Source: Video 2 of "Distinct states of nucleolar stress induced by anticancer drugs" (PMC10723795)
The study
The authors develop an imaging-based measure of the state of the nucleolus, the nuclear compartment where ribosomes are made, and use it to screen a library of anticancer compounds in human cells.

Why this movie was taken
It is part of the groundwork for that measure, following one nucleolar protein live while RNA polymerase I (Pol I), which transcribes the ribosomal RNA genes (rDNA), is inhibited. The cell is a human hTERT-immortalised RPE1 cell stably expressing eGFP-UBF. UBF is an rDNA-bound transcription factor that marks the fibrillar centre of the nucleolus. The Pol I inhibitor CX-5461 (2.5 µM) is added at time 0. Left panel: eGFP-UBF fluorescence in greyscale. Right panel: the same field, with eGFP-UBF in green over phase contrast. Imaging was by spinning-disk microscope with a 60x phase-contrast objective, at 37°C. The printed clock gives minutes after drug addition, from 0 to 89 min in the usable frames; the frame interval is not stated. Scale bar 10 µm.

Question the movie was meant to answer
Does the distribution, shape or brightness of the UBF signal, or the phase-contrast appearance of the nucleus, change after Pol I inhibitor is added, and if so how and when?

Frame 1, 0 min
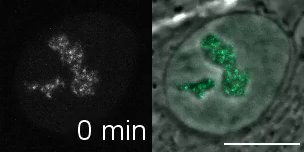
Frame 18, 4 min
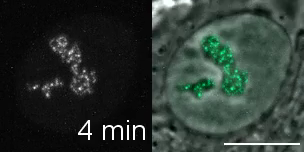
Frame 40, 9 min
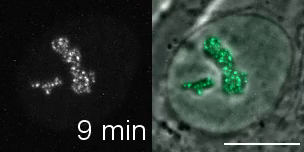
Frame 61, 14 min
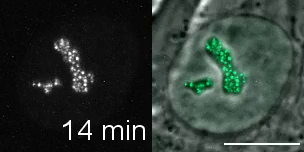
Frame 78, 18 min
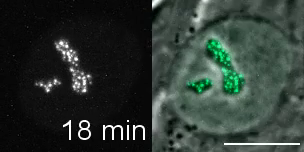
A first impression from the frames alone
Nucleolar shrinkage may be rounding and densification more than loss of material. Frames: projected nucleolar area falls strongly, with most of the loss before about 67 min. Over the same period the UBF-free interior becomes darker in phase and its bright surround stronger, most clearly from about 28 min. Known: a flattened body that rounds up has a smaller projected area and a longer optical path at constant volume. Inference: the earlier reading, that the granular component shrinks because pre-ribosomes leave, is not forced by the images. The body could be rising toward a sphere or concentrating its contents with little mass lost. The early area loss by 9 min is rapid for ribosome maturation alone. A change in phase focus would also alter darkness.

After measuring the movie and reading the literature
Drug-treated nucleoli get denser, not just rounder
When ribosomal RNA synthesis was blocked, nucleoli in all three filmed cells lost about two thirds or more of their projected area while looking optically denser, which suggests true compaction rather than a flat body merely rounding up, although height was never measured.

The test that would settle this, nucleolar height and quantitative dry mass, cannot be run on these movies. Volume and total mass are therefore inferred.

The shrinkage is real. In this one cell both nucleoli shrink, together from 23.5 to 7.9 µm2, nearly all before 67 min. The early loss is soft: 5 to 14% by 9 min by two contours, and a stricter fixed threshold even shows growth because the body is darkening.

The darkening is also real, but its timing was misread. Allowing for the green overlay, the interior darkens mainly in the first 20 min, then reaches the black limit of the display. Later darkening seen by eye is mostly UBF clearing from the interior. The bright rim jumps at 28-29 min beside an image shift, so focus probably contributes. The two other CX-5461 cells darken steadily without that problem, making 3 of 3 cells. Neither of two flavopiridol cells does so.

Rounding at constant volume looks unlikely. All six starting bodies in three cells would have had to average about 0.26 to 0.59 µm thick (inference), and one nearly round nucleolus shrank from about 2.3 to 1.4 µm across.

Components behave differently, in one cell each. By 30 min nucleolar nucleolin is at 42% while the nuclear total is at 93%, so it moved to the nucleoplasm; NPM1 remains at about 92% while area is 49%. The paper plots the nucleolin trend in 10 cells and shows NPM1 concentrating.

One measurement goes against a simple loss account. Phase darkness multiplied by area, a crude mass proxy, is flat in Video 1 and rises about a third in Video 6. Non-linear phase contrast underrates broad bodies, so this cannot decide. It leaves the first reader's second option open: concentration with little net mass lost.

The best-supported reading is a nucleolus that loses volume, concentrates NPM1, releases nucleolin and rounds. Cause is untested.

The biology is largely known. Tomography and 3D confocal imaging in actinomycin D-treated HeLa cells found smaller volume with higher refractive index and rounded surfaces. CX-5461 was reported to give compact, spherical, smaller nucleoli from 15-20 min. The source figures opened show remnants and caps but no volume or density. Only a component-by-component mass balance remains open, so interest is low to modest.

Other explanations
1. Rounding of a flattened body at constant volume explains most of the area loss: about 15%. For: elongated bodies become circular; NPM1 integral and phase depth x area are roughly conserved. Against: needs 0.26-0.59 µm starting thickness in 6 of 6 bodies; a near-round body shrinks too; nucleolin mean falls to about 69% at 30 min in a maximum projection, where thickening should raise it.
2. Material leaves in proportion to volume with no rise in density: about 10%. For: nucleolin leaves. Against: darkening in 3 of 3 cells, NPM1 concentrates in 1 of 1, published refractive index rises with actinomycin D.
3. Focus or display artefact explains all the darkening: about 5%. For: clipping, green veil and the 28-29 min step here. Against: unclipped gradual darkening in 2 of 2 other CX-5461 cells. It does account for much of the first reader's late timing.
The argument that loss by 9 min is too quick for ribosome maturation is weak: 5-14% over about 7 min would follow from a first-order exit time near an hour (inference). NPM1-cell loss is faster, 26% by 10 min, so fast early compaction is not excluded.

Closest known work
PMC6679011 (passages and results opened), nearest: optical diffraction tomography plus 3D confocal of HeLa. High-dose actinomycin D (blocks Pol I, II, III) lowers nucleolar volume dramatically, raises nucleolar refractive index (0.36% against 0.16% for cytoplasm/nucleoplasm), rounds the surface and makes B23 (NPM1) compact and evenly bright. Essentially the proposed test. Differs: drug, cell line, no total dry-mass balance seen.
PMC9385865 (passages opened): CX-5461 makes HeLa nucleoli small, compact and spherical from 15-20 min, lowers area, and is summarised as "diminished nucleolar volume". Same drug and effect; no refractive index seen.
PMC11089468 (passages opened): actinomycin D rounds nucleoli; shape attributed to outward rRNA flow. Explains rounding, not mass.
PMC13743745 (passages opened): nucleoli become more circular as nascent rRNA falls.
PMC7732746 (opened by word search): no match for actinomycin D, CX-5461 or transcription.
LEFT AS NEW: only a component-by-component balance during CX-5461, from one cell per marker.

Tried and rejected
Averaging red and blue for phase failed because green leaks into blue (discarded). Automatic nuclear masks failed in early frames of Videos 1 and 6, replaced by per-object contours and overlay-based nuclear masks with three thresholds. My first report called Video 6 darkening confounded by overlay; a check shows it survives correction without clipping. It also dropped phase depth x area; that proxy is now reported, because it goes partly against my reading. In the main movie the proxy is unusable after about 20 min (clipping). The 119 min Video 6 row in a check includes a neighbouring cell and was ignored; a check excludes that region. Video 1 nuclear total drops to 66% by 58 min (bleaching, mask or drift), so I rely on its 30 min values. A "thickness equals width" volume assumes its own answer and is not evidence. UBF intensity was not used for mass because the display saturates.

